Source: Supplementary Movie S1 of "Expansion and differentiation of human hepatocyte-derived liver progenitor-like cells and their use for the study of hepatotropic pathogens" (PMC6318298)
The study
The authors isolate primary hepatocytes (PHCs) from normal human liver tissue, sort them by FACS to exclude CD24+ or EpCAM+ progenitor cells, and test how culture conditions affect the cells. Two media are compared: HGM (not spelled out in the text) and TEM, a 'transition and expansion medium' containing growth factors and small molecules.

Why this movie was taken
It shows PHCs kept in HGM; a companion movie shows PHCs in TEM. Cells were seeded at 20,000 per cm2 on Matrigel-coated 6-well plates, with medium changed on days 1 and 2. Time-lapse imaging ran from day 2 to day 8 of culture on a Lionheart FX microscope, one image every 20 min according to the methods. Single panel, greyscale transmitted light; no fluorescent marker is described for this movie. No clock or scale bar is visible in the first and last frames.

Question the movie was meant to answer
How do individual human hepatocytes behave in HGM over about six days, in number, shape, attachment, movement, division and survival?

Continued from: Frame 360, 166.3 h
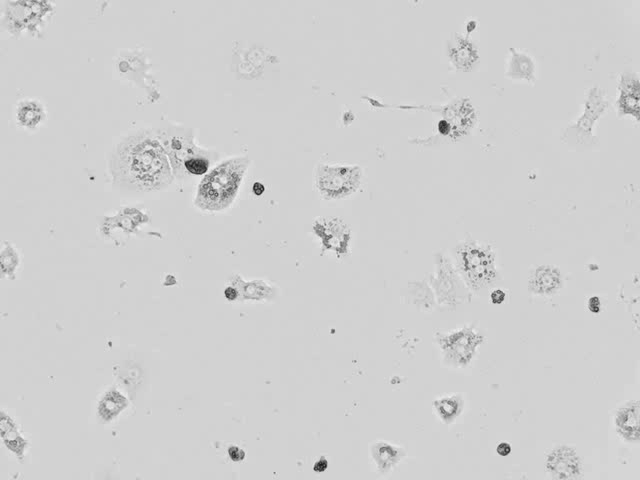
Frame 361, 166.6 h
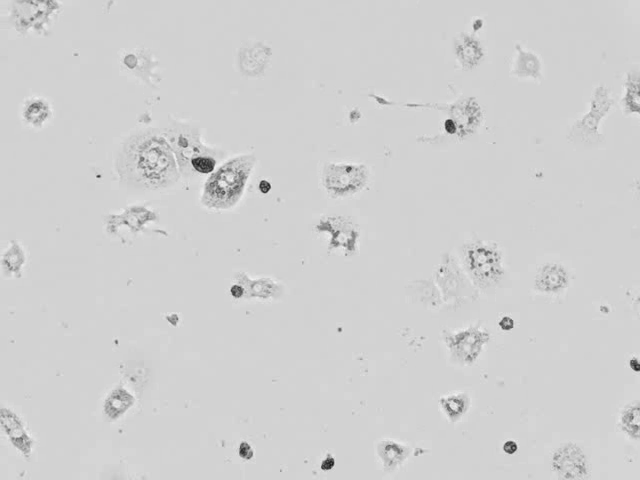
The hepatocytes that still grip the Matrigel stay where they are relative to one another, while loose remains keep drifting around them. The whole field again moves slightly, but several bodies move separately and in broadly the same direction. The dark body beside the vesicle-rich cell on the right slides away from it, the one farther right goes several times as far, and a pale fragment nearby shifts too. That strengthens the view that they are passively carried and loosely held. The body on the thin cell below the former island stays attached.

I can now settle part of the upper-left question: the beaded tip of that cell's process has come free and lies near the former island, so it was a settled or shed fragment, not firm evidence of retraction. The round body at its margin remains.

The ragged cell near mid-field deepens its side notch, probably retracting between adhesions. The island's upper cell shows two pale bodies, likely nuclei, though focus has changed. No division or new death is visible.

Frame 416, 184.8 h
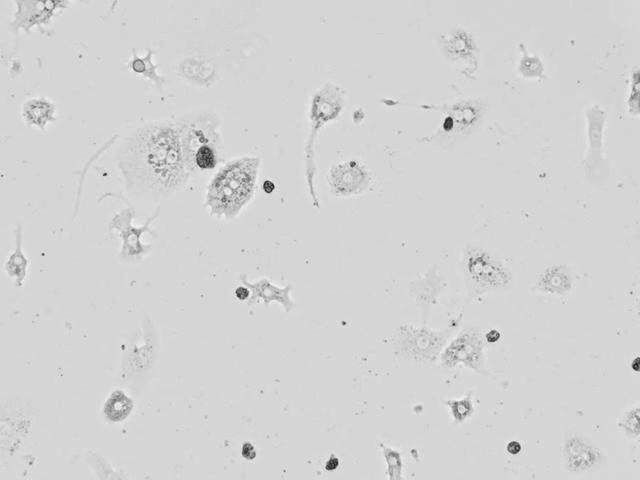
The surviving hepatocytes enter a motile phase with few losses and no new division. The ragged mid-field cell, whose notch I read as retraction between adhesions, was instead reorganising before migration. By 175.9 h it has narrowed and begun crawling past its round neighbour, and by 184.8 h its body lies several cell widths away, trailing a long, thin tail. Front protrusion is probably outpacing rear adhesion release.

The cell that furrowed at 152.5 h stays very thin and crawls as one unit; at 184.1 h its two pale nuclei still lie side by side within one outline, which strengthens the view that it ended its M phase binucleate. In the right-hand group, a very thin cell leaves the vesicle-rich cell and spreads against the angular cell by 181.8 h, so this new pair comes from movement. The ragged cell below the island becomes star-shaped with concave edges, which suggests tension between a few adhesion sites. The island's former lower cell broadens slightly, with a serrated margin and prominent vesicles.

The dense cell stays compact. The lower-left spindle is lost from view near the field edge, its fate unclear. The long thread near the island changes position too much to be a fixed process; it is probably drifting material.

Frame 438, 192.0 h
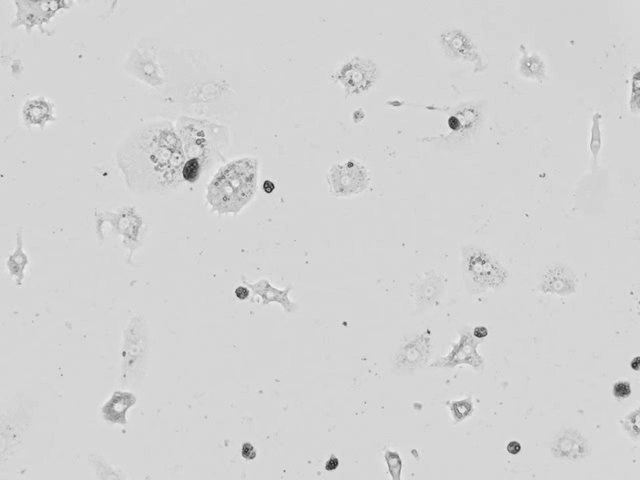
Hepatocytes end the recording still motile and remodelling their adhesions, with no further division and no clear new death. The tailed mid-field cell completes a migration cycle: its tail shortens in steps while the body advances, is a fine thread by 190.7 h and gone by 192.0 h, leaving a rounded, spread cell. Release of rear adhesions, followed by loss of polarity, probably explains this.

The star-shaped cell below the island fills out into a granular body. The very thin cell above the island, the one that went through mitosis and now holds two nuclei, contracts and then respreads close to the island. The upper-left cell loses its round body by 188.4 h and flattens, favouring a loosely attached body over a bleb. The island's upper cell broadens its lamella as the dense cell shifts along its border, so that cell has not been released.

The recently formed right-hand pair parts as the angular cell draws in, so contact was again temporary. The long thread leaves view, confirming drift, and a dark sphere enters at the right. HGM thus sustained some cells, and let one go through mitosis, without expanding the population here.

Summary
Isolated hepatocytes survive by gripping Matrigel, probably through integrins, and spreading with actin-rich edges against cortical tension. At 48 h many were round and compact. By 57.9 h several had flattened, while others retracted, blebbed or crenated. From about 65 h, spread cells crawled with broad fronts and trailing tails, and some left the main island.

Deaths came singly throughout, often as collapse within about 20 min followed by lobing (a central-pair cell, 89–95.5 h; a two-nucleus cell, 164.0–164.3 h). This resembles apoptosis, though nothing marks it. Neither spreading nor contact guaranteed survival. Loose bodies were cleared together near 85.6 and 166.0 h, probably by fluid shear, so those drops in number are not bursts of death.

One cell entered mitosis. It left the island near 65 h, enlarged its nucleus, rounded at 152.1 h and furrowed at 152.5 h, then flattened again with two nuclei and no visible border, so cytokinesis probably failed.

Contacts formed and broke: the four-cell island held until about 127 h, then its lower cell separated, and several pairs met and parted. Late survivors were thinner, often vesicle-rich and still motile at 192 h, with few late losses.

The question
The movie answers most of it. In HGM, hepatocytes declined from roughly 90 bodies at 48 h to fewer than 40 at 192 h, most of the latter spread, and the area they cover fell from about 23% to 14% of the field. Field displacements and cell wash-off make this approximate. Survivors changed from round or compact to flat, angular, tailed or star-shaped (48.0, 111.6 and 192.0 h), and many crawled (77.0, 184.8 h). Division was rare: one clear M phase, which did not yield two lasting separate cells. Other apparent new pairs came from movement, separation or drift; one that parted near 85 h was already two cells at 48 h. A further division, especially in the jump at 58.2 h or outside the field, cannot be excluded. Death is likely but unmarked. In the companion TEM movie, covered area rose from about 22% to 48%, with large spread cells over much of the field, but one field per medium cannot separate growth from survival and spreading.

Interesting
1. A migratory, thin hepatocyte entered mitosis late and ended with two nuclei. Human hepatocyte organoids make binucleate cells by late furrow regression [PMC11090133], and the same process is likely here. Mitosis is clear; failed cytokinesis is probable, since a faint membrane could be missed. Add a membrane dye and histone reporter, image every 5 min, and stain for anillin and EdU.

2. Living cells carry dead bodies for hours without evident engulfment. One lost both bodies at 166.0 h and remained spread, so surface adhesion is likely, perhaps with limited phagocytic capacity. I am fairly confident for that cell, less so generally. Image labelled apoptotic bodies with membrane and pH-sensitive dyes, and block phosphatidylserine recognition.

3. The island's dense cell retracted around 86 h yet stayed beside its neighbours to 192 h, while other compact cells detached. Cell junctions may retain a contracted, possibly dying cell. Retention is clear; viability and mechanism are unknown. Combine E-cadherin staining with a viability dye, then disrupt cadherin and watch for release.

